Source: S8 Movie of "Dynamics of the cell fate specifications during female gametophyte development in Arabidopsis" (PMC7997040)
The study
The authors film living Arabidopsis thaliana ovules cultured in vitro to follow nuclei, cell formation and cell-type markers in the female gametophyte, which contains an egg cell, a central cell, two synergid cells and three antipodal cells. They also isolate individual cell types for RNA sequencing and study the myb98 mutant, which lacks a transcription factor important for synergid cells.

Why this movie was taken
It is the wild-type reference for a matching movie of a myb98 ovule. The ovule carries MYB98pro::NLS-mRuby2, a red fluorescent protein with a nuclear localisation signal, made where the MYB98 promoter is active; it is used to follow synergid nuclei. Single panel, shown in greyscale, spinning-disk confocal. Images every 10 min; the printed clock (hr:min) runs from 00:00, the onset of observation, to 26:00 in the last usable frame. Whether the file holds one continuous clip is not certain. Scale bar 20 µm. The ends of the ovule are not labelled in the frames.

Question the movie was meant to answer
In a wild-type ovule, where is the MYB98 promoter reporter seen, and how do its signal and the positions of the labelled nuclei behave over time?

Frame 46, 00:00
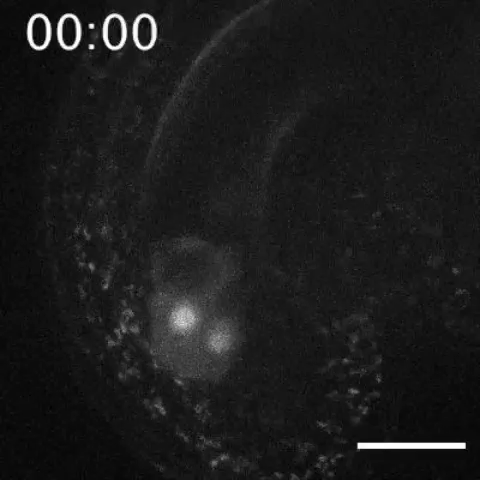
The female gametophyte here has already set aside cells with an active MYB98 promoter: NLS-mRuby2 fills two nuclei, each about 6 µm across and roughly 7.5 µm apart, most likely those of the two synergids. The embryo sac lies inside the ovule's integuments, whose granular signal is probably plastid autofluorescence. Known work places the synergids beside the egg cell at the micropylar end, where the pollen tube enters; they secrete attractants, and MYB98 switches on many genes for this job and for building the filiform apparatus, the elaborated wall at the synergid tip. The labelled end is therefore probably micropylar, with the central cell and antipodals extending along the curved sac.

A weak haze surrounds the nuclei, probably reporter in synergid cytoplasm that has not been imported. It also rims a darker compartment on the inferred chalazal side, most likely a synergid vacuole, though part of the egg cell is possible.

Farther along, against the concave sac wall and nearly 30 µm from the pair, the central cell holds a much fainter, soft-edged patch, less than a tenth as bright as the nuclei. It could be reporter around the central-cell nucleus, left from broader early expression, or plastid autofluorescence; MYB98 comes on during cellularisation and is only later restricted to synergids (PMC10200956).

The movie tests whether the reporter stays in this pair and how steadily the nuclei hold their places, as the baseline for myb98. Cell formation itself is not shown here.

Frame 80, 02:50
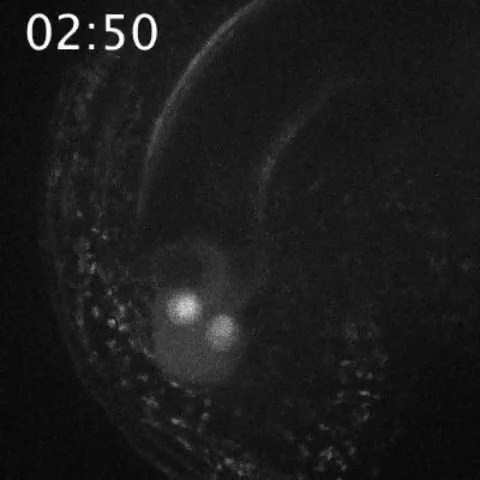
The two presumed synergids carry nearly all of the MYB98 reporter, and no third nucleus gains a clear outline. The soft patch in the central cell persists, but it is only about a twentieth as bright as the brighter nucleus and weakens after 01:00. This would fit early, broader reporter being lost as expression narrows to synergids, although autofluorescence is not excluded. By 01:00 a second faint lobe shows beside the concave sac wall, chalazal to the dimmer nucleus; it is probably the vacuolate end of the other synergid, since paired chalazal compartments appear in the matching myb98 movie.

The nuclei are not fixed in place. They come to about 5.5 µm apart by 00:30, separate to nearly 8 µm by 01:30, and shift slightly toward the inferred micropylar end. Between 02:20 and 02:50 both move back chalazally, the brighter one by 3–4 µm, while the cells' micropylar boundary barely shifts, so the nuclei moved within the cells. Such short, reversible excursions probably reflect actin-based positioning or vacuole pressure, neither of which is labelled.

Both nuclei keep their size, about 6 µm. By 02:10 a brighter core sits off-centre in the brighter one, possibly its nucleolus. Diffuse reporter still fills the micropylar cytoplasm, while the chalazal dark compartment persists with a fainter rim.

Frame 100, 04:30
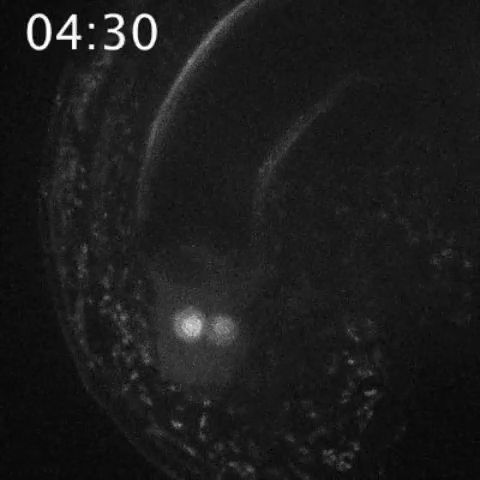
The two presumed synergids keep repositioning their nuclei inside cells whose micropylar outline stays roughly in place. The pair is widest at 03:00, about 8.5 µm apart. The brighter nucleus then reverses its earlier chalazal excursion: it moves about 1 µm toward the micropyle by 03:20, pauses, then moves nearly 2 µm after 04:10. The other wavers by about 1 µm with little net movement, so the pair ends side by side, about 6 µm apart. This unequal motion argues against whole-ovule drift and fits separate nuclear positioning in each cell, probably through cytoskeletal forces or vacuole shape.

The off-centre core, about 3 µm across, lies on the chalazal side facing the neighbour for most of this time, most clearly in the brighter nucleus. It is probably the nucleolus, where basic NLS-tagged proteins can accumulate, though no nucleolar marker confirms this.

Nuclear reporter holds steady while cytoplasmic reporter and the chalazal rim fade by roughly a fifth or more. Nuclear import catching up with synthesis would give this, but a change of focus could contribute. The central-cell patch sinks close to background, and no new nucleus shows MYB98 promoter activity.

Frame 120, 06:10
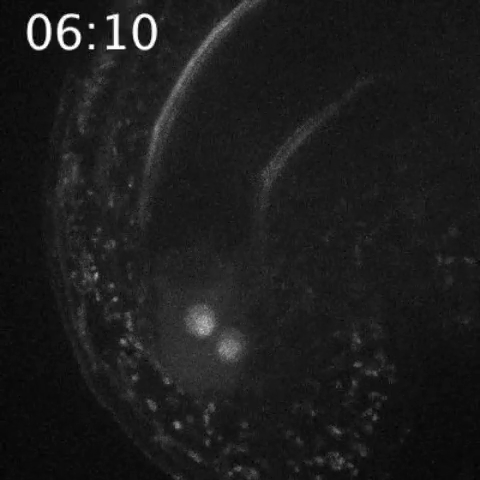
The synergids shift their nuclei past one another along the micropylar–chalazal axis, so the pair is staggered rather than level. They first come closest, about 4.5 µm apart at 04:50. The brighter nucleus dips about 2 µm toward the inferred micropyle by 05:20, briefly leading its neighbour, then returns. The largest change follows 05:50: the dimmer nucleus moves about 2 µm micropylar while the brighter retreats about 1 µm, leaving them nearly 7 µm apart. The integuments drift by about 1 µm, but drift cannot drive two nuclei in opposite directions. Each cell therefore probably positions its nucleus independently, perhaps through actin or a changing vacuole.

As the brighter nucleus dips, its core swings to the micropylar side facing the neighbour and nears the nuclear edge, which fits a nucleolus in a rolling nucleus; tilt or focus could do the same. The other nucleus now also has an off-centre brighter region.

The brighter nucleus loses about a quarter of its signal while the dimmer holds, so the two become closer in brightness; cytoplasmic reporter falls as well. Reporter has begun to be lost faster than it is replaced in at least one cell, or that nucleus has left the best focus. MYB98 promoter activity remains visible only in this pair.

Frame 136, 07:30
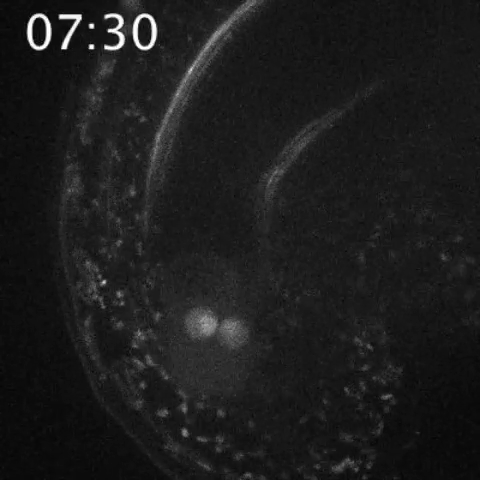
The two presumed synergids bring their nuclei from staggered to nearly level, ending almost touching but with separate outlines, about 5.5–6 µm apart. The brighter nucleus moves about 2 µm chalazally by 06:20, widening the gap to about 8.5 µm, then drifts back toward the inferred micropyle. The other eases about 1 µm chalazally by 06:40 and moves more than 2 µm further after 07:10. The nearby integument meanwhile drifts about 1.5 µm the opposite way, so these chalazal moves are the nuclei's own. Their different timing supports independent positioning in each cell. Nuclei this close probably lie against the wall the synergids share, perhaps held there by cytoskeleton or pushed by vacuoles; neither is labelled.

Both nuclei now show the presumed nucleolar core on the side nearer the neighbour, most clearly from 06:20 to 07:10, so the two cores face each other. The second core is less centred on that side by 07:30.

The chalazal rim is barely above the compartment it encloses, and nuclear and cytoplasmic reporter both decline by about a tenth to a fifth, while the sac wall brightens. A general loss of focus would dim the wall too, so net reporter loss, through bleaching or slower synthesis, is a likely contributor. MYB98 promoter activity remains visible only in this pair.

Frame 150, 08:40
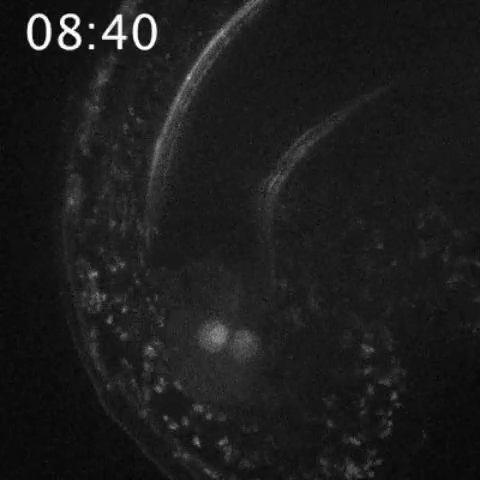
The two presumed synergids now move their nuclei largely in step, in contrast to the opposed movements of earlier intervals. Both end just over 2 µm nearer the inferred micropyle and just over 2 µm sideways. The dimmer nucleus leads slightly before 08:00 and then pauses, while the brighter one makes most of its micropylar shift after 08:10. They remain close, with separate outlines about 5–6 µm apart.

The integument beside the synergids shifts the same way by about 1 µm sideways and 1.5–2 µm toward the micropyle, and the sac wall by somewhat less, so tissue displacement accounts for much of this. Up to about 1 µm remains as possible nuclear movement within the cells, too little to assign to vacuoles or cytoskeleton.

The brighter nucleus keeps its presumed nucleolar core on its neighbour's side, giving no clear sign of rolling. The dimmer one loses about a quarter of its signal and the brighter one about a tenth, while the sac wall stays bright, so reporter loss probably contributes alongside any focal change. Reporter haze still fills the synergid cytoplasm weakly, and no third nucleus shows MYB98 promoter activity.

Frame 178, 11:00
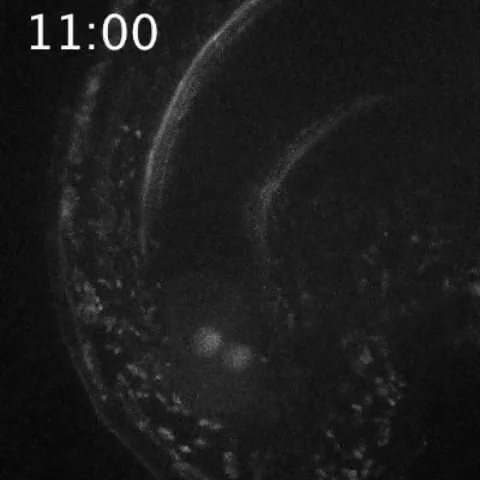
The presumed synergid pair keeps its nuclei as close neighbours but becomes more staggered, with the once-dimmer nucleus nearer the inferred micropyle. After small shifts until 09:50, the brighter nucleus moves over 1.5 µm micropylarly by 10:10. By 10:30 the other advances over 1 µm while the brighter begins to back up, recovering about 1 µm by 11:00. The ovule tissue beside them shifts about 1.5 µm micropylarly and nearly 1 µm sideways over the whole interval. Tissue displacement therefore covers the brighter nucleus's net change, and only its neighbour ends about 1 µm ahead of the tissue. The brief divergence still suggests separate positioning in each cell. The gap stays between about 5.5 and 7 µm, perhaps because the cells' cytoplasm or vacuoles confine the nuclei.

The nuclei become nearly equal in brightness because the first loses about 30% of its signal while the other holds. Off-centre brighter regions remain detectable. The haze of cytoplasmic reporter also weakens, yet the convex sac wall keeps its brightness, so a general loss of focus is unlikely. Bleaching, slower reporter synthesis, or a depth change of one nucleus could each contribute. MYB98 promoter activity remains visible only in this pair, with no sign of nuclear division.

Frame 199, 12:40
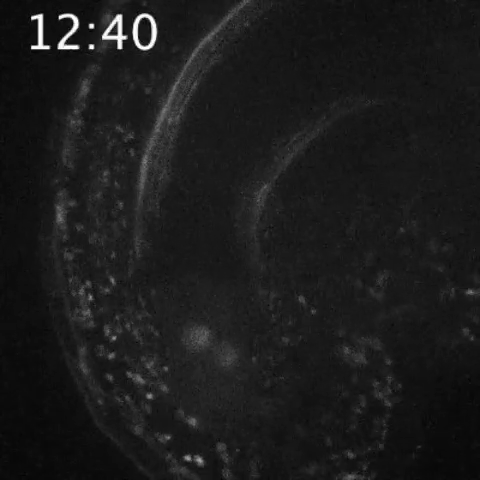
The presumed synergids keep their nuclei as a close pair, about 5.5–7 µm apart, and both make the same excursion. From 11:00 to 12:00–12:10 they creep about 1.5 µm toward the inferred micropyle, then both reverse by 12:40, the brighter one by over 2 µm and its neighbour by about 1.5 µm. The integument beside them moves less than 1 µm the other way over the interval, so the reversal belongs to the nuclei rather than to the tissue. Moving together suggests a force common to both cells, such as a shift of their vacuoles or of the neighbouring egg cell; neither is labelled. Both also shift about 2 µm sideways, roughly half of which the sac wall and integument share.

Both nuclei continue to dim steadily, the first by about a fifth and its neighbour by about 40%. The convex sac wall and integument plastids hold their brightness, which favours net loss of reporter in the synergids, by bleaching or lower synthesis, over a general change of focus. Off-centre brighter regions can still be made out in both, though noise increases as they dim. MYB98 promoter activity is still visible only in this pair.

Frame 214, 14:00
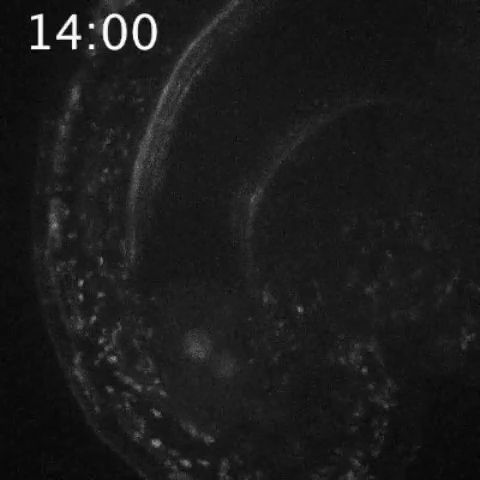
The presumed synergids hold their nuclei as a staggered pair, apart from one brief separation. The gap widens from about 6 µm to 7.5–8 µm at 13:10, mainly because the brighter, chalazal-side nucleus shifts away from its neighbour, then closes to about 6.5 µm by 14:00. Such a reversible excursion fits the separate positioning proposed earlier. Both nuclei end nearly 2 µm nearer the inferred micropyle. The adjoining integument moves less than 1 µm that way and the sac wall hardly at all, so about half of this shift is the nuclei's own.

Both nuclei fade by about a fifth to a quarter, so the neighbour, already the weaker, now barely stands above the cytoplasmic haze. The first keeps a stronger region, now on its micropylar side, possibly the nucleolus. The cytoplasmic haze fades by about a third as well. Parallel loss from both nuclei and the cytoplasm fits bleaching or slower synthesis of the reporter better than a tilt hiding one nucleus; whether the promoter itself is less active cannot be told. Integument plastids regroup between time points, which suggests the surrounding cells are still active. No third nucleus shows the reporter.

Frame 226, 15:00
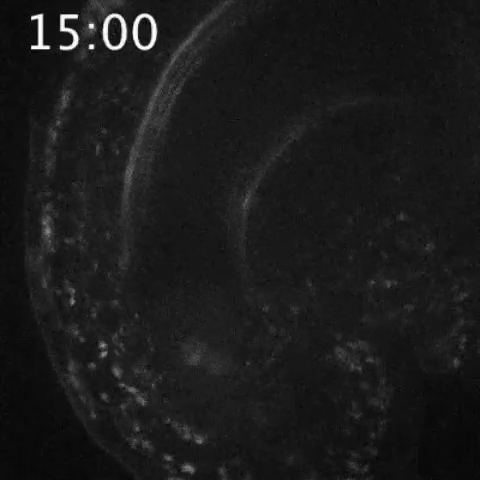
The presumed synergids bring their nuclei closer and less staggered after another brief separation. The gap opens from about 6.5 µm to nearly 8 µm at 14:20–14:30, closes to about 6 µm within ten minutes and ends near 5 µm. Most of the closure comes from the fainter nucleus moving toward its partner by about 1.5 µm after 14:30. The chalazal-side nucleus shifts about 1 µm toward the inferred micropyle, but the adjoining integument does the same, so that part is tissue displacement. Separate positioning in each cell remains the best reading, probably by cytoskeletal forces or vacuole shape.

Both nuclei keep fading, by about a quarter since 14:00. By 15:00 the first is still a full-sized body with a brighter core on its micropylar side, within weak haze, so there is no sign that the nucleus is shrinking or breaking down. The loss is gradual rather than sudden, and the sac wall is still distinct, which makes bleaching or lower reporter production more likely than an abrupt depth change. No third nucleus shows the reporter.

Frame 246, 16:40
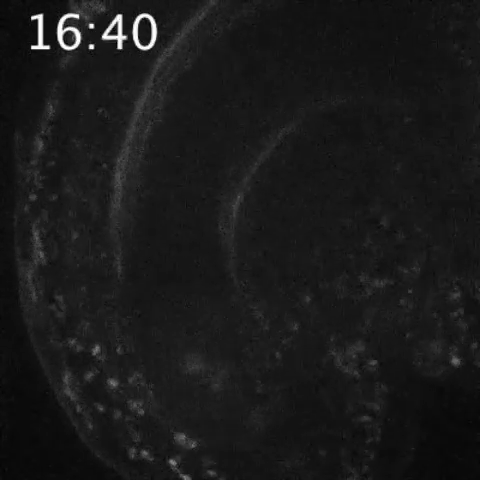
The presumed synergids still keep weak MYB98 promoter reporter in both nuclei, which stand out as two separate bodies through 15:20–16:20. The clearer nucleus holds a nearly constant brightness until 16:30 and then dips slightly; its neighbour, after a small rise near 15:30, keeps fading. Neither returns to its earlier strength, so this is a pause in a long decline rather than a recovery.

The gap widens from about 5 µm to nearly 7 µm at 15:20, then closes again to about 5 µm by 16:40. Both nuclei end 2–2.5 µm nearer the inferred micropyle, but the adjoining integument moves nearly as far, so they are mostly carried by the tissue. Meanwhile the sac wall and outer integument shift sideways by about 1–1.5 µm, steadily rather than suddenly, yet the nuclei and the integument beside them barely follow. The ovule is probably pivoting slightly or expanding unevenly, so this mismatch alone does not prove movement within the synergids.

As the reporter fades, a faint round patch becomes visible some 10–17 µm beyond the nuclei toward the micropyle. It may be the filiform-apparatus region or autofluorescent micropylar tissue. It has no nuclear outline, and no third labelled nucleus appears.

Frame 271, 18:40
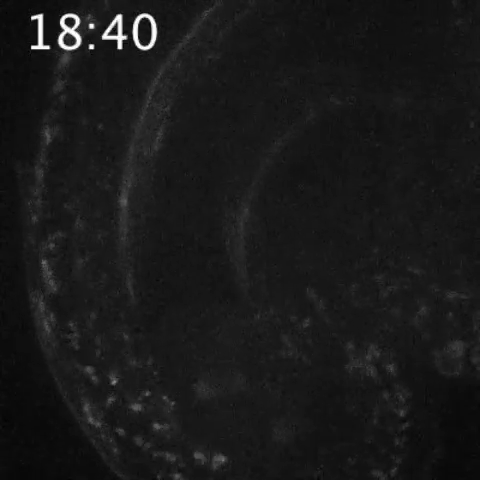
The presumed synergids still hold weak MYB98 promoter reporter, and their nuclei rearrange while the whole ovule slowly displaces. Until 18:00 both nuclei travel with the tissue, which moves about 3 µm toward the inferred micropyle and 2 µm sideways over the two hours, as uneven growth or slow pivoting of the cultured ovule would give.

Between 18:00 and 18:40 the nuclei move in opposite directions. The clearer one advances nearly 3 µm toward the micropyle and its neighbour retreats nearly 2 µm chalazally, turning a staggered pair into a level one still about 5 µm apart. The adjoining integument shifts less than 1 µm meanwhile, so the synergids are probably still positioning their nuclei separately, although such faint outlines make the distances approximate.

Both nuclei lose roughly another 40% of their brightness, with no recovery. Bleaching or lower reporter production therefore becomes more plausible, alongside any depth change. The faint patch toward the micropyle does not dim in parallel. It travels with the tissue and lacks a nuclear outline, so it is more likely autofluorescence of micropylar tissue or wall than reporter; no third labelled nucleus is evident.

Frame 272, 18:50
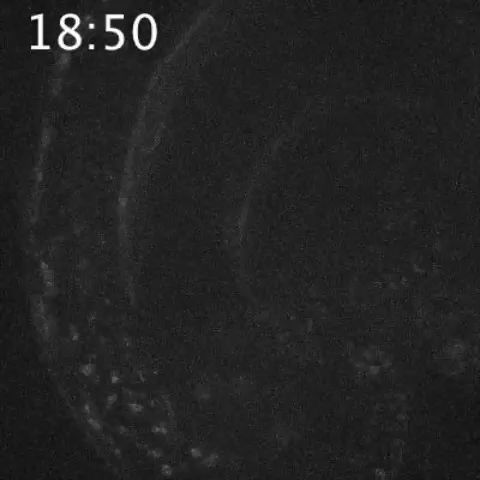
The presumed synergids show no clear biological change in these ten minutes. Both nuclei are still just detectable as faint patches about 6 µm apart and roughly level, within about 1 µm of their previous places, so the pair has neither separated nor visibly broken down. The sac wall and most integument plastid groups also hold their positions, so the slow displacement of the whole ovule seen over the previous two hours adds little here.

Nuclei, sac wall and integument plastids all dim together while the background becomes lighter and noisier. Unrelated tissues would hardly lose signal in one step, so this is most likely a change in imaging or display contrast, perhaps with some focus shift, rather than synergids turning off MYB98. Reporter brightness can therefore no longer be compared directly with earlier hours. No third labelled nucleus is evident, but a weak one could now go undetected.

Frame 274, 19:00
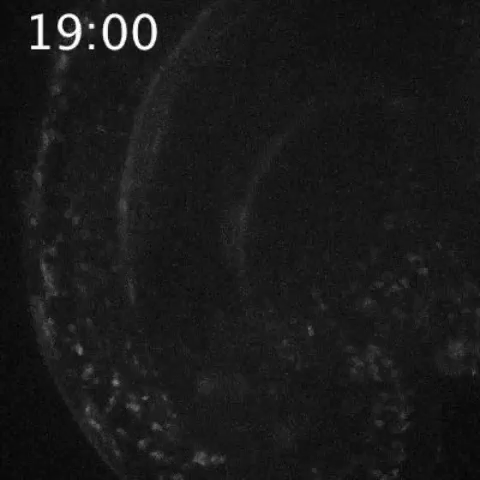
The presumed synergids still retain weak MYB98 promoter reporter, with little sign of a change in the cells over these ten minutes. Integument plastids and the embryo-sac wall sharpen together and the background darkens again. This recovery supports the view that the general dimming at 18:50 came from imaging or focus, not from a physiological change across the ovule.

The clearer nucleus recovers with the rest, regaining about nine-tenths of its contrast at 18:40, much as the sac wall does; its neighbour stays a barely separable patch beside it. Nothing suggests that the synergids lost reporter during the dim time point beyond their slow earlier decline. The pair stays level, about 5 µm apart, with no displacement that can be separated from noise. No third labelled nucleus emerges as contrast returns, so there is still no evidence that MYB98 promoter activity has spread beyond the pair.

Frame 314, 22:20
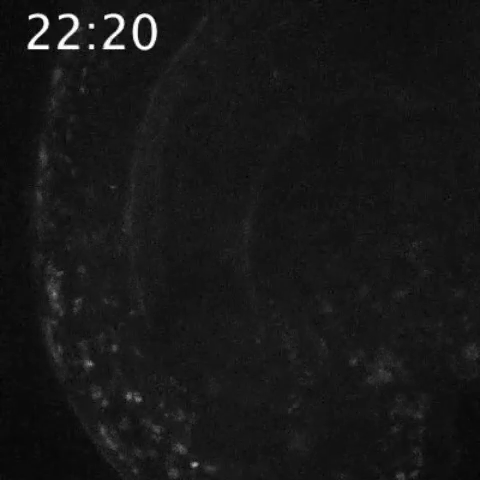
The presumed synergids lose their visible nuclear reporter over these three hours. Both nuclei linger as faint neighbours about 5–7 µm apart until roughly 21:20, ever closer to background, and neither outline can be placed by 22:20. This completes the gradual decline of the previous hours and is unlike the uniform dimming at 18:50. Both sides of the embryo-sac wall also fade gradually, although many integument plastids remain bright. Bleaching is a likely cause, with a shift or tilt of the sac out of focus or lower synthesis possibly adding to it. In the matching myb98 movie the same NLS-mRuby2 fades over a similar span while GFP driven by the same promoter persists, so losing this reporter does not show that MYB98 is off or that the nuclei have broken down.

The ovule keeps shifting slowly: integument near the synergids moves about 2–3 µm toward the inferred micropyle and 1–2.5 µm sideways, mostly before 21:10. This fits continued uneven growth or pivoting in culture. The faint patch farther toward the micropyle travels with the tissue and keeps its brightness as the nuclei fade, which argues against its being the same reporter. It gains no nuclear outline, and no new labelled nucleus appears.

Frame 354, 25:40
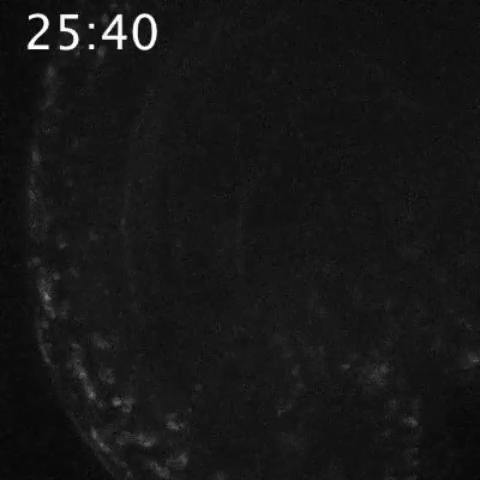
The presumed synergids give no usable nuclear MYB98 promoter signal in these three hours, and no other cell of the sac gains a labelled nucleus. Both sac walls fade further, especially after 24:00, with only a faint trace of the inner wall at 25:40. Bleaching, loss of focus or both could explain this; the absence cannot show that the synergids have died or switched off MYB98. The faint patch at the micropylar end is still present, as expected if it is autofluorescence rather than reporter.

The integument cells keep rearranging their plastids. Separate clusters below the outer surface gather by 24:30 into a nearly continuous row, which persists to 25:40. Plastid movement within living cells probably contributes, though changing depth could bring different plastids into view.

The ovule's convex surface shifts about 1.5 µm outward, and the sac walls and the plastid clusters on the concave side follow the same way by roughly 0.5–1 µm. A slow shared drift, slightly uneven across the ovule, fits this better than expansion. The wild-type baseline for nuclear position therefore rests on the earlier hours.

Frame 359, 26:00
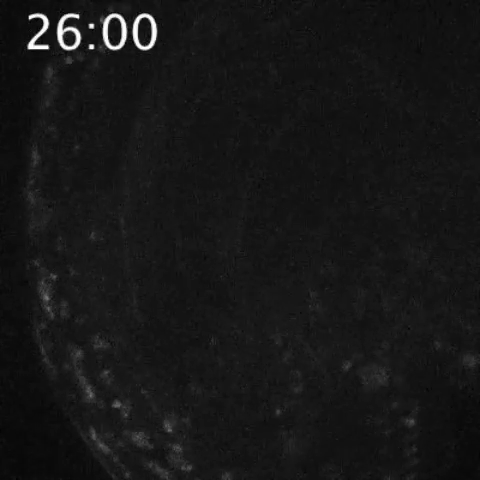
The presumed synergids still show no detectable MYB98 promoter reporter in their nuclei, and no other cell of the sac lights up, so these last twenty minutes add nothing about nuclear position or promoter activity. The sac walls remain only as faint traces in the same places, within about 0.2 µm.

The integument cells are the only part still visibly changing. The continuous plastid row below the outer surface keeps its form, but a neighbouring streak of plastids, still elongated at 25:50, draws into a compact cluster by 26:00, while the ovule's outline and most other clusters hold their places. Local regrouping without tissue displacement fits plastids moving inside living cells, though a small depth change could contribute.

Across the movie, distinct nuclear reporter appeared only in the one pair. Its nuclei stayed close neighbours, about 4.5–8.5 µm apart, with small reversible shifts for as long as they could be followed; their later fate is unresolved.

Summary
Synergids are the two accessory cells beside the egg cell; in other work they guide the pollen tube, and MYB98 drives many genes for this role. Here, NLS-mRuby2 marks one nuclear pair, most likely the synergids', already active at 00:00. Reporter haze fills their cytoplasm and rims a dark chalazal compartment, probably a vacuole. A far weaker, soft patch in the central cell fades over the first 3–4 hours.

Until about 16:40 the nuclei stay close neighbours, 4.5–8.5 µm apart, but shift by 1–4 µm and back. They sometimes move in opposite directions (05:50–06:10, and again 18:00–18:40), so each cell probably positions its own nucleus, perhaps by cytoskeleton or vacuole shape. Nuclear size stays near 6 µm in the early hours. Nuclear signal is steady until about 04:30, then falls gradually and without lasting recovery, halving about every 5.5 hours to 12:00 and faster afterwards. From 16:40 the ovule also displaces slowly by about 3 µm. By 22:20 no nucleus can be placed, and the sac wall has faded too. Integument plastids still regroup up to 26:00.

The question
The movie answers this partly. The reporter is in two adjacent nuclei near the inferred micropylar end, with weaker cytoplasmic signal, and no other cell gains a distinct labelled nucleus (00:00, 07:30, 14:00). The early central-cell patch is at most a tenth as bright and may be autofluorescence. The pair persists without visible division or lasting separation, although the nuclei alternate between staggered and level; 00:00–14:00 shows this best. Signal declines in both nuclei and the cytoplasm while integument plastids stay bright. In the matching myb98 movie, NLS-mRuby2 also fades over many hours while GFP from the same promoter persists, so the loss is not evidence of promoter shutdown; bleaching is likely, with depth change or lower synthesis possible. The change at 18:50 affects all tissues and is probably imaging. After about 21:20 neither position nor promoter activity can be judged. Synergid identity rests on promoter and location, as no egg-cell marker is present, and reporter onset is not shown.

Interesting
1. The nuclei make small, reversible, sometimes opposed movements while remaining neighbours. This could mean each synergid tethers its nucleus loosely against vacuole or cytoskeletal forces. I am fairly confident of the motion, including where it exceeds tissue displacement, but not of the cause. Actin and tonoplast markers, 3D stacks and actin inhibitors would test it.

2. A brighter core about 3 µm across lies off-centre in one nucleus from about 02:10 and swings from its chalazal to its micropylar side near 04:30–05:00. The other nucleus has one too, and the two cores face each other at 06:20–07:10. They may be nucleoli in rolling nuclei. Confidence is moderate for the core and low for rolling; a fibrillarin marker imaged in 3D would decide.

3. Over the first four to five hours the cytoplasmic haze weakens while nuclear signal holds or rises; afterwards both decline together. Nuclear import may catch up with synthesis before reporter loss takes over. Confidence is low, because focus and bleaching also vary. A constitutive reference reporter and varied illumination would separate these.

4. The central-cell patch fades early, and a similar faint glow lies chalazal to the synergids in the myb98 movie. MYB98 is known to be switched on during cellularisation and later restricted to synergids (PMC10200956), so this could be leftover early reporter. Confidence is low; a central-cell nuclear marker and an unlabelled ovule would test it.

